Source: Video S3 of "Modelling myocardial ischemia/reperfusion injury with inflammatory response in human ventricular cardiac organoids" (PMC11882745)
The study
The authors grow chambered cardiac organoids from human pluripotent stem cells, blocking retinoic acid signalling with BMS493 to favour ventricular heart muscle cells. They use hypoxia/reoxygenation (H/R) to imitate the loss and return of blood supply to the heart, and examine how the organoids respond.

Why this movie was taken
It is part of the basic description of organoids put through H/R. Day 21 organoids were kept in medium without glucose or serum at 0.1% oxygen, then returned to medium with glucose and serum at 21% oxygen; the standard scheme is 24 h of each. The movie appears to be transmitted-light (bright-field) with no fluorescent marker. It is a single panel showing one large rounded organoid, cut off at the top and bottom of the field. There is no printed clock, label or scale bar; frame interval and real duration are not stated. The cell line is not given for this movie, but is probably the hiPSC line ZB11AOF. Untreated organoids are filmed in a separate movie.

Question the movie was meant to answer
What movement, if any, does an organoid show after H/R, and how strong, regular and widespread is it?

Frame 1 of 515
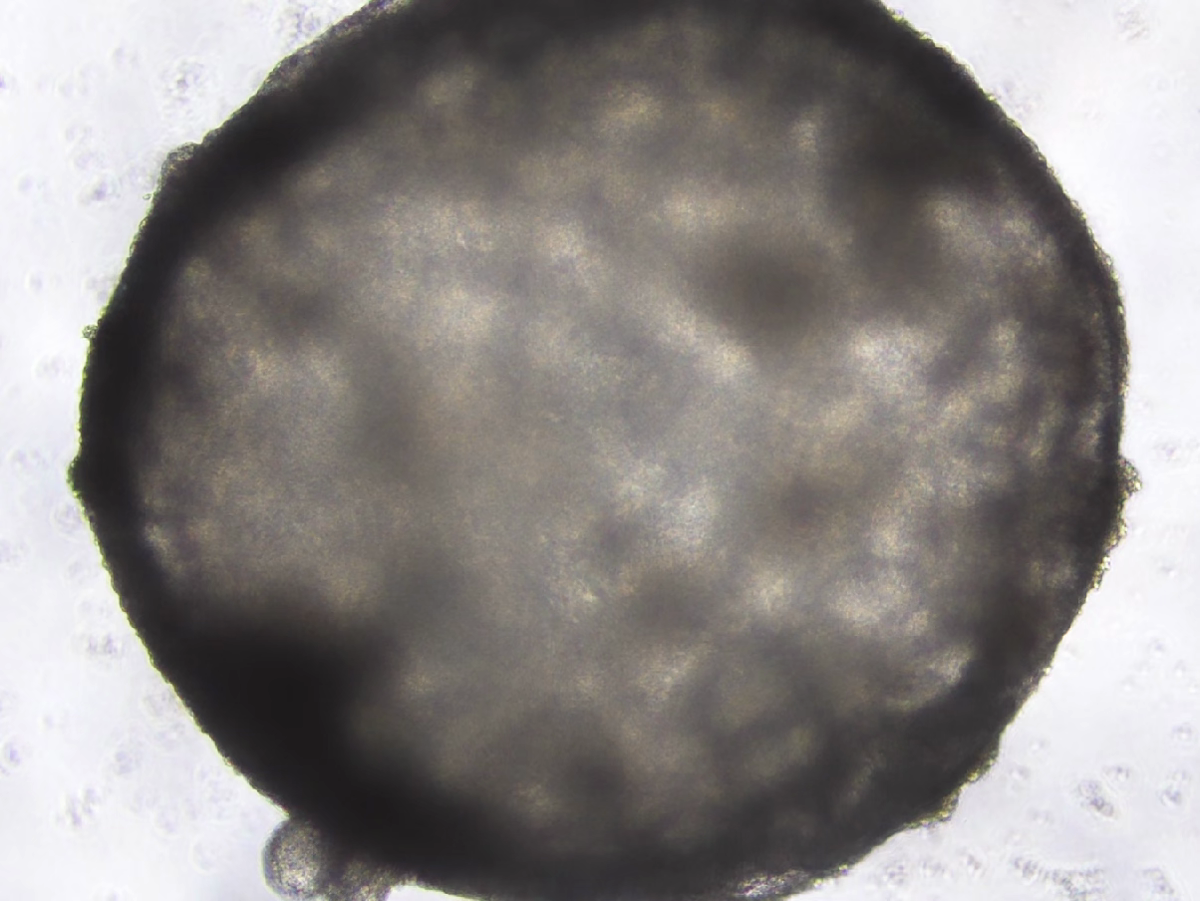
This organoid is a hollow ball of human ventricular-type heart muscle, probably with some stromal and lining cells, that has already been through oxygen and glucose deprivation and then resupply. Its wall blocks most light where it is seen edge-on, making a dense rim, while the thinner centre transmits light, which fits a wall around a fluid-filled chamber. The mottling and the dense mass at one margin suggest uneven wall thickness, though folds or packed dead cells would look similar.

In working heart muscle, an action potential passes between cells through gap junctions, calcium enters and triggers further release from the sarcoplasmic reticulum, and sarcomeres shorten; ATP then powers calcium removal and relaxation. Hypoxia starves this cycle of ATP, and in other heart models reoxygenation adds oxidative stress, calcium overload and mitochondrial damage. The movie therefore asks how much coupled, rhythmic shortening survives.

At this moment the tissue is still one cohesive body with a mostly continuous border, so the injury has not broken it apart. Small buds and ragged cell clusters cling to its surface and debris lies around it, possibly shed by dying cells, although cultured organoids also shed without injury. One still frame cannot tell whether the muscle is beating, or in which phase.

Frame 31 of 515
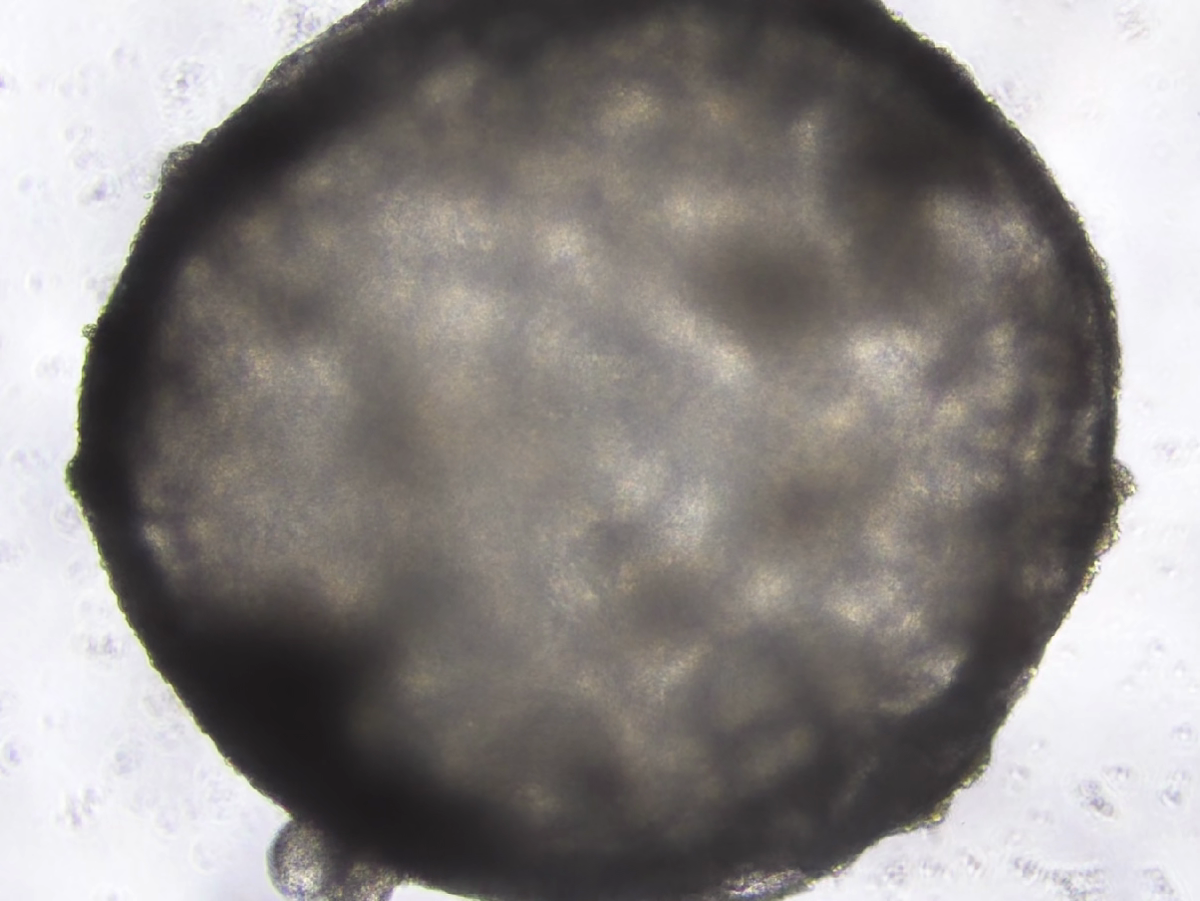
The organoid's muscle has probably just begun a contraction, which would mean that some excitable, shortening tissue survived H/R. The wall stays almost still for most of the interval. Then, within the last few frames, the margin opposite the dense mass draws slightly inward, carrying its attached cell cluster and the neighbouring wall texture with it. The opposite margin shifts slightly outward and the bud beside the dense mass is also displaced, while debris in the medium stays put, so the tissue is moving rather than the stage.

A quiet period followed by quick displacement fits a diastolic pause and then calcium-triggered sarcomere shortening. The unequal movement could mean that one region shortens more strongly and pulls or pushes the rest through the wall and the enclosed fluid, but a freely resting organoid could also rock as it contracts. The shortening is small, and without recoil or a second cycle, neither relaxation nor rhythm can be judged yet.

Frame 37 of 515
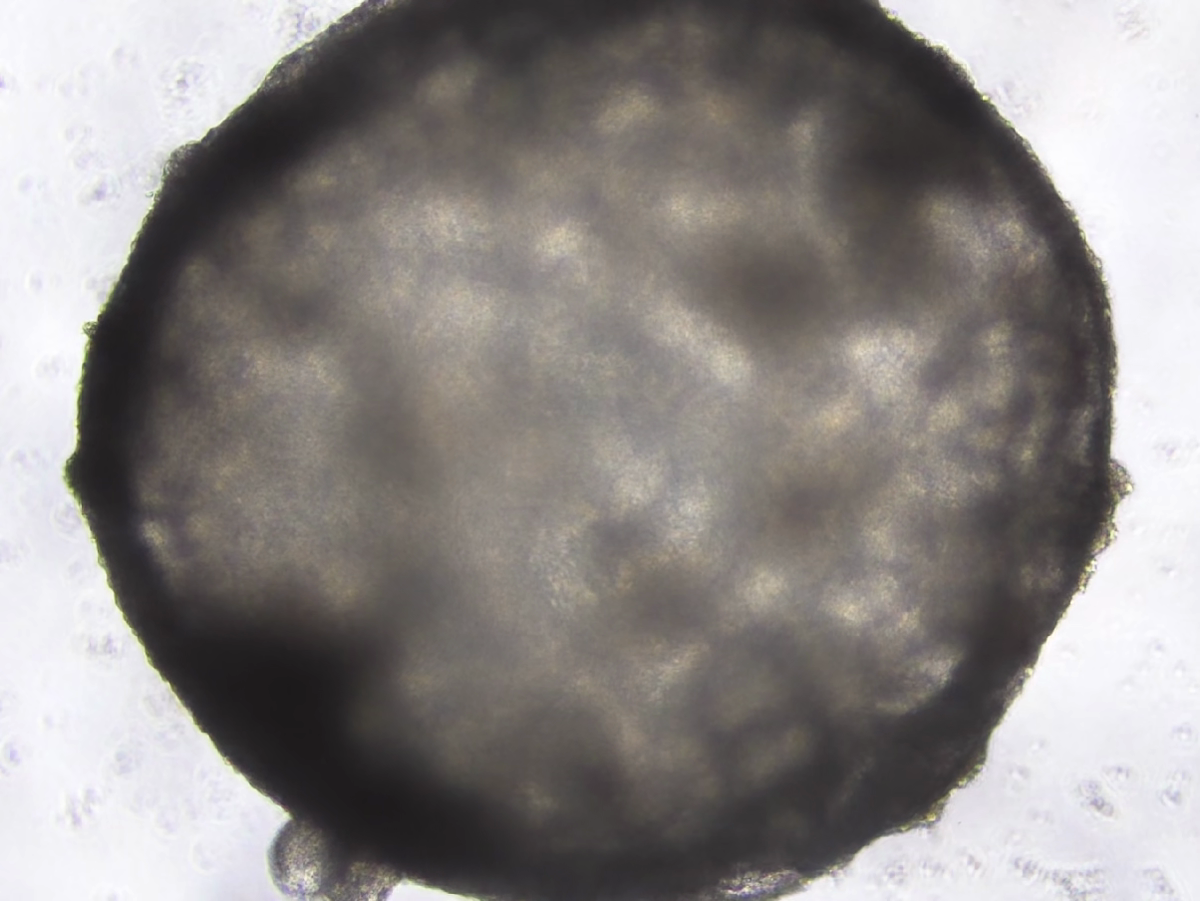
The muscle is still contracting, and the shortening now involves tissue on both sides of the organoid. The wall opposite the dense mass covers about another third of its inward travel in six frames and begins to slow, with its attached clusters and lower flank following. Mottled tissue just inside, beside the dense mass, is drawn further still, towards the dense side. The dense-side margin itself edges only slightly outward.

The bud beside the dense mass has shifted along the wall towards the lower flank, and the lower flank has shifted towards the bud, so the wall between them has shortened. Two attached landmarks approaching each other, together with the narrowing outline, favour real sarcomere shortening over simple rocking, although a small tilt could add to it.

Under this, calcium is probably still high enough to keep myosin cross-bridges cycling, and SERCA has not yet cleared enough for the wall to relax. The small movement of the dense-side outline need not mean weak muscle there, because tissue just inside it moves strongly; the margin may be stiff, held by the dish, or pushed out by fluid in the chamber.

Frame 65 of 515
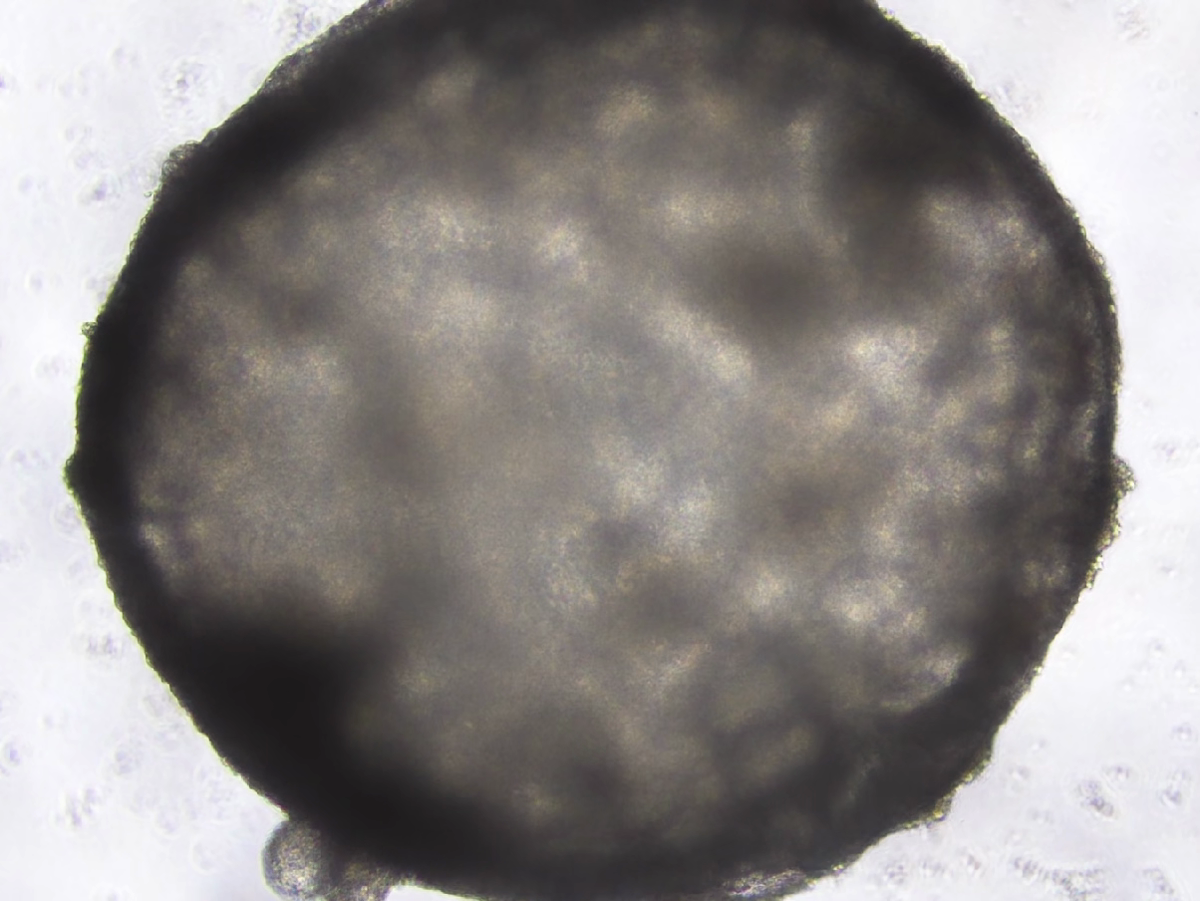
The organoid's muscle passes through the peak of this contraction and begins to relax. The wall opposite the dense mass slows, rounds off at its innermost position, then turns outward during roughly the last ten frames; at the end it has recovered a little under half of its travel. The visible width starts to recover before that wall turns, because the dense-side margin is still edging outward until it too reverses.

Relaxation is not simultaneous. The bud beside the dense mass and the lower wall return almost fully first, while the wall opposite the dense mass and the tissue beside the mass lag behind. Calcium is probably being cleared by SERCA and sodium-calcium exchange, so cross-bridges detach and the stretched wall recoils; the order could reflect shorter activation, a thinner wall or less load in the lower part.

The outward movement is about half as fast as the inward one, as usual in heart muscle, which shortens faster than it relaxes. The smooth rounded peak makes this one contraction and its recovery, rather than a pause followed by a second beat. Some excitable, coupled muscle therefore probably survived H/R, though rhythm cannot yet be judged.

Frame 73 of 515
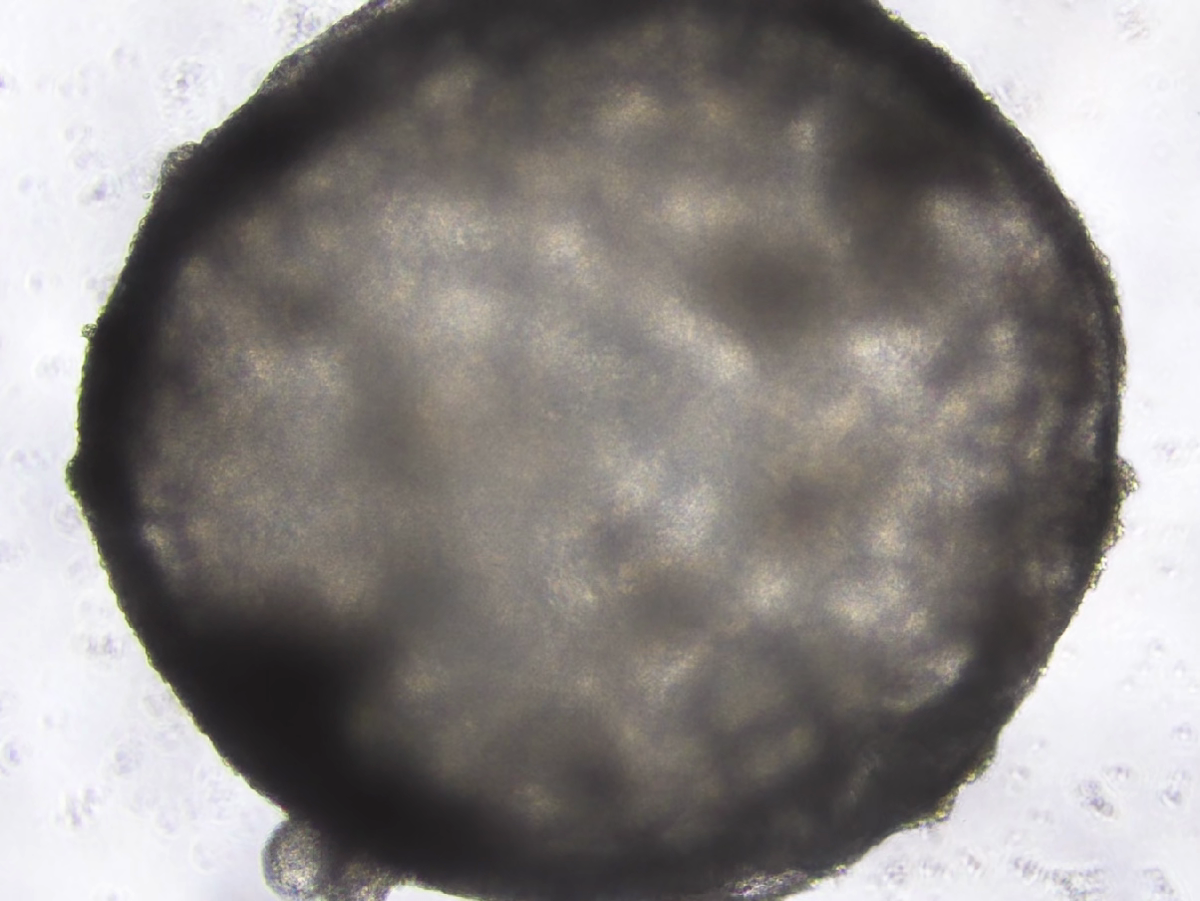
The organoid's muscle is still relaxing. The wall opposite the dense mass keeps moving outward throughout these frames and slows, and by the end it has recovered about three quarters of its inward travel. Its attached clusters and the mottled tissue inside follow, including the tissue beside the dense mass that had been pulled furthest. Calcium is probably still falling, leaving fewer attached cross-bridges to oppose elastic recoil of the wall.

The dense-side margin moves back inward at the same time, by roughly half as much. About half of the outward shift is therefore true widening of the organoid, and the rest is the whole body shifting back towards its resting place. The bud is already at rest, so the lower wall has finished relaxing before the rest.

The decelerating return after a faster inward stroke fits the relaxation phase of a single beat and leaves little room for a contraction reaching its own peak. Regular beating after H/R remains untested, because only one cycle has been seen.

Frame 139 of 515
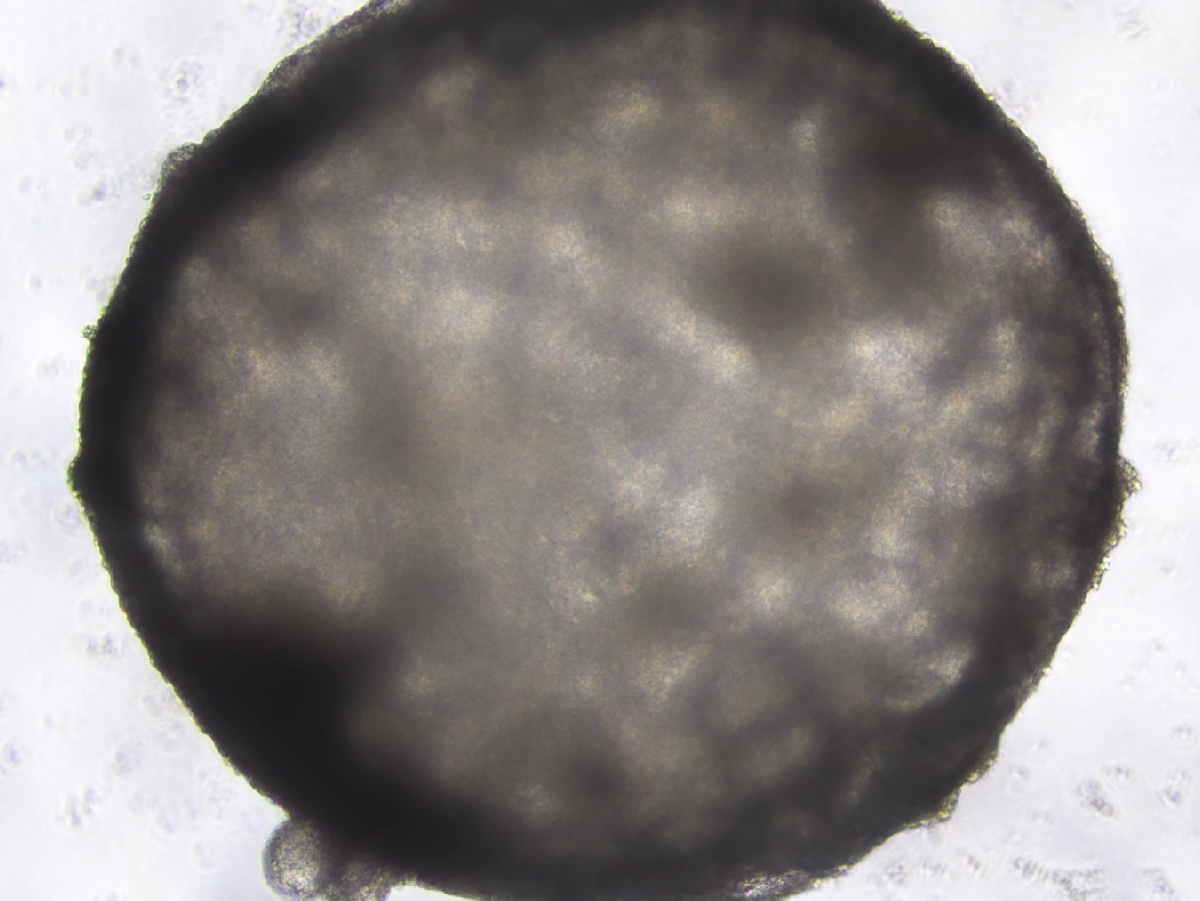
The organoid's muscle has relaxed and is now at rest. The wall opposite the dense mass and its attached cluster drift outward by the last quarter of their travel, mostly in the first third of the interval, and then stay in place close to where they began the movie. The bud does not move.

The dense-side margin drifts inward over the same period, so the width had nearly recovered early on and most of the remaining drift is the whole organoid sliding back. This tail therefore says little about how fast calcium is cleared or how fast the wall recoils; a body displaced in viscous medium, or one lightly attached to the dish, would settle like this.

The full return to the starting outline argues against contracture, in which lasting calcium overload or lack of ATP would keep cross-bridges attached. In the resting muscle, pacemaking cells are probably depolarising slowly towards threshold. The rest is already longer than the contraction that preceded it, so any beating is infrequent relative to its own duration. Without an untreated comparison here, this slowness cannot be attributed to H/R.

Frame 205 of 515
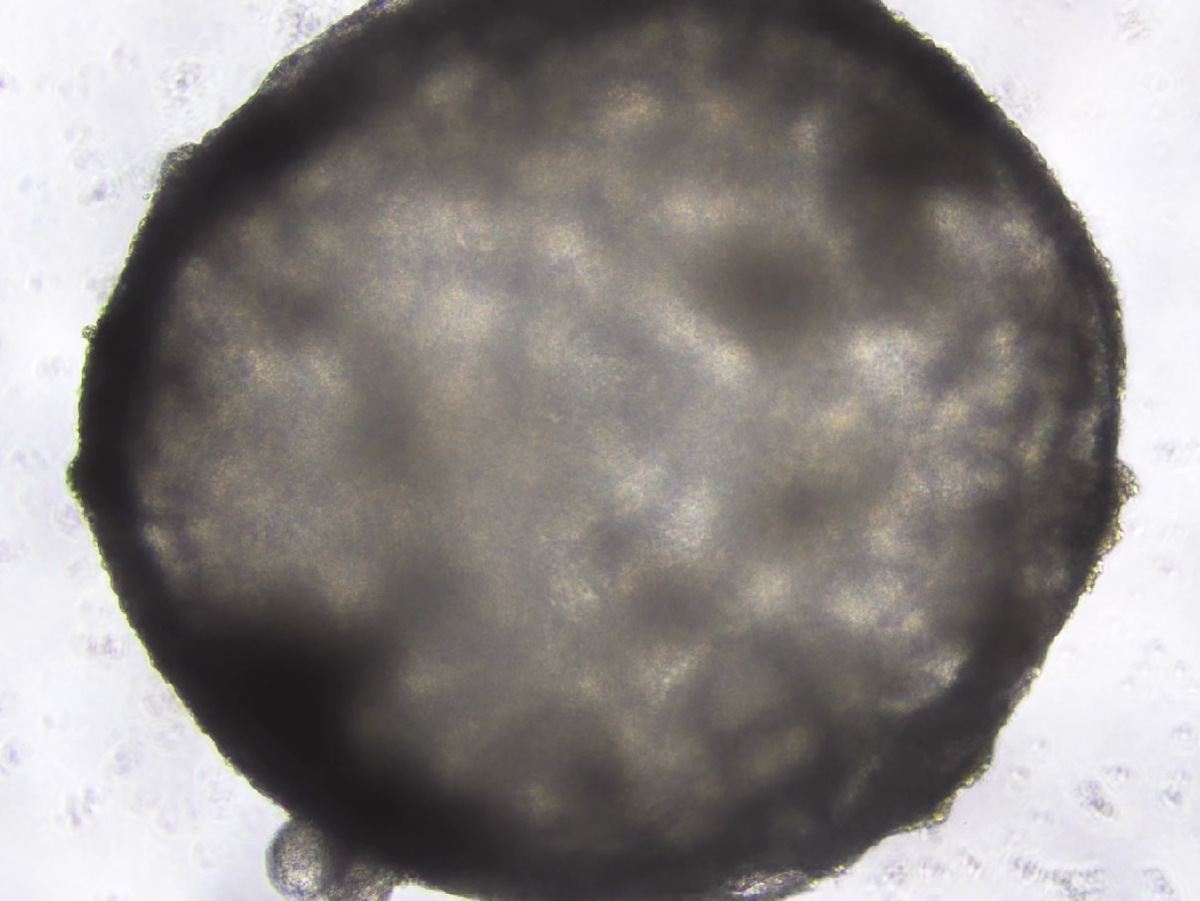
The organoid's muscle has started a second contraction after a long rest, stronger evidence that excitable, shortening tissue survived H/R. The wall stays still until about frame 202. The lower flank then moves first, and within one to three frames the wall opposite the dense mass and the tissue inside it follow. The bud beside the dense mass shifts towards the lower flank at the same moment, the dense-side margin moves slightly outward, and debris in the medium stays put.

The onset comes about 176 frames after the first and repeats its order, so activation probably starts in or near the lower wall each time and spreads to the rest through gap junctions. A mechanical pull from the first region to shorten would give a similar short delay, and bright-field cannot separate the two.

The likely trigger is a spontaneous action potential that lets calcium in and releases more from the sarcoplasmic reticulum. The bud and flank moving towards each other again argues for real shortening, with some whole-organoid shift added. Two onsets suggest infrequent beating, but one interval cannot establish regularity.

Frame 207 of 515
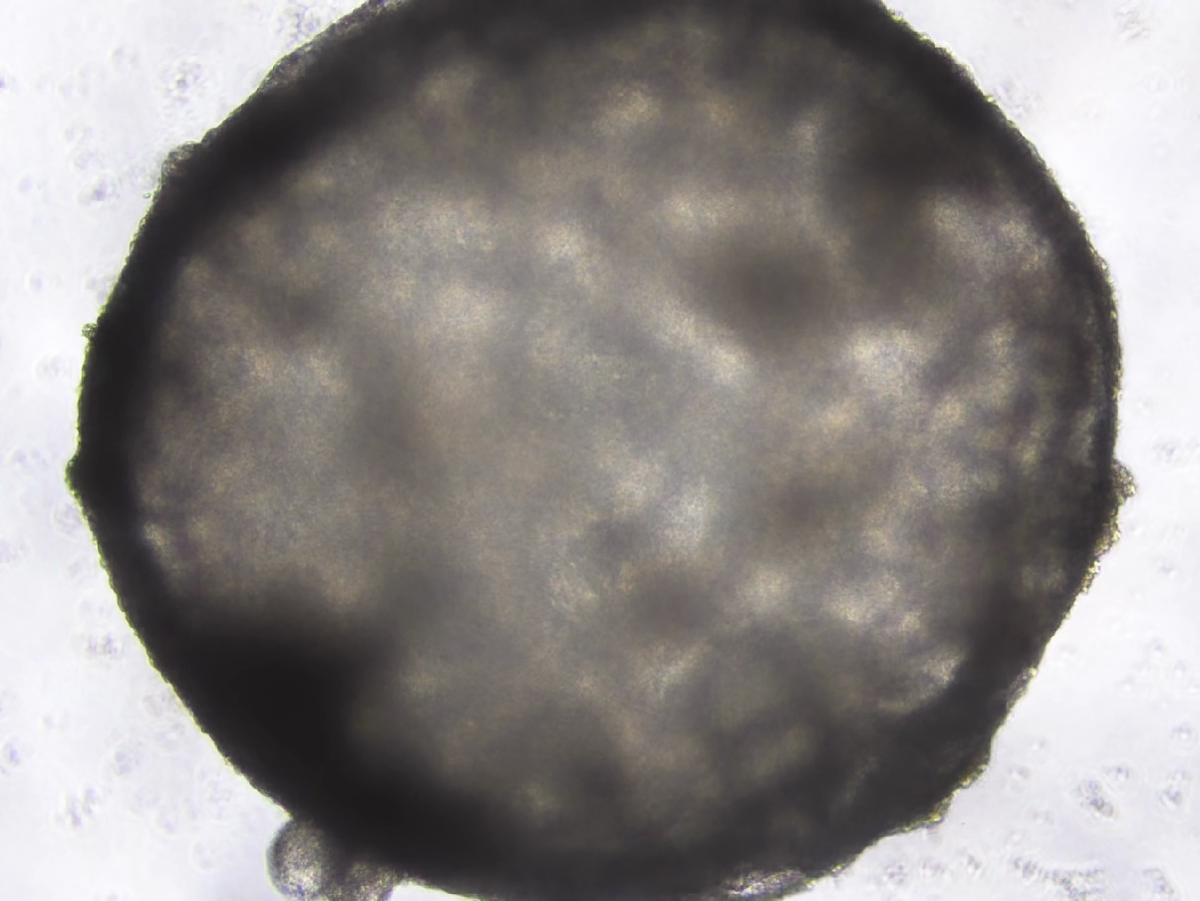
The muscle is in the fastest part of its second contraction. In these two frames the wall opposite the dense mass covers about a quarter to a third of its whole inward travel, most in its upper part, which started later and is now catching up with the lower flank. Tissue beside the dense mass also begins to be drawn towards the dense side.

This upward recruitment fits activation spreading along the wall, or the already shortening lower wall pulling its neighbour. The dense-side margin and the bud move little, so the visible width narrows, which favours shortening over the whole organoid sliding or rocking, although a small tilt could still contribute.

Calcium released by the action potential is probably still engaging more cross-bridges, because speed is near its maximum. The quiet dense-side outline may be stiff, held against the dish or pushed outward by fluid in the chamber. Neither peak strength nor relaxation can be judged yet.

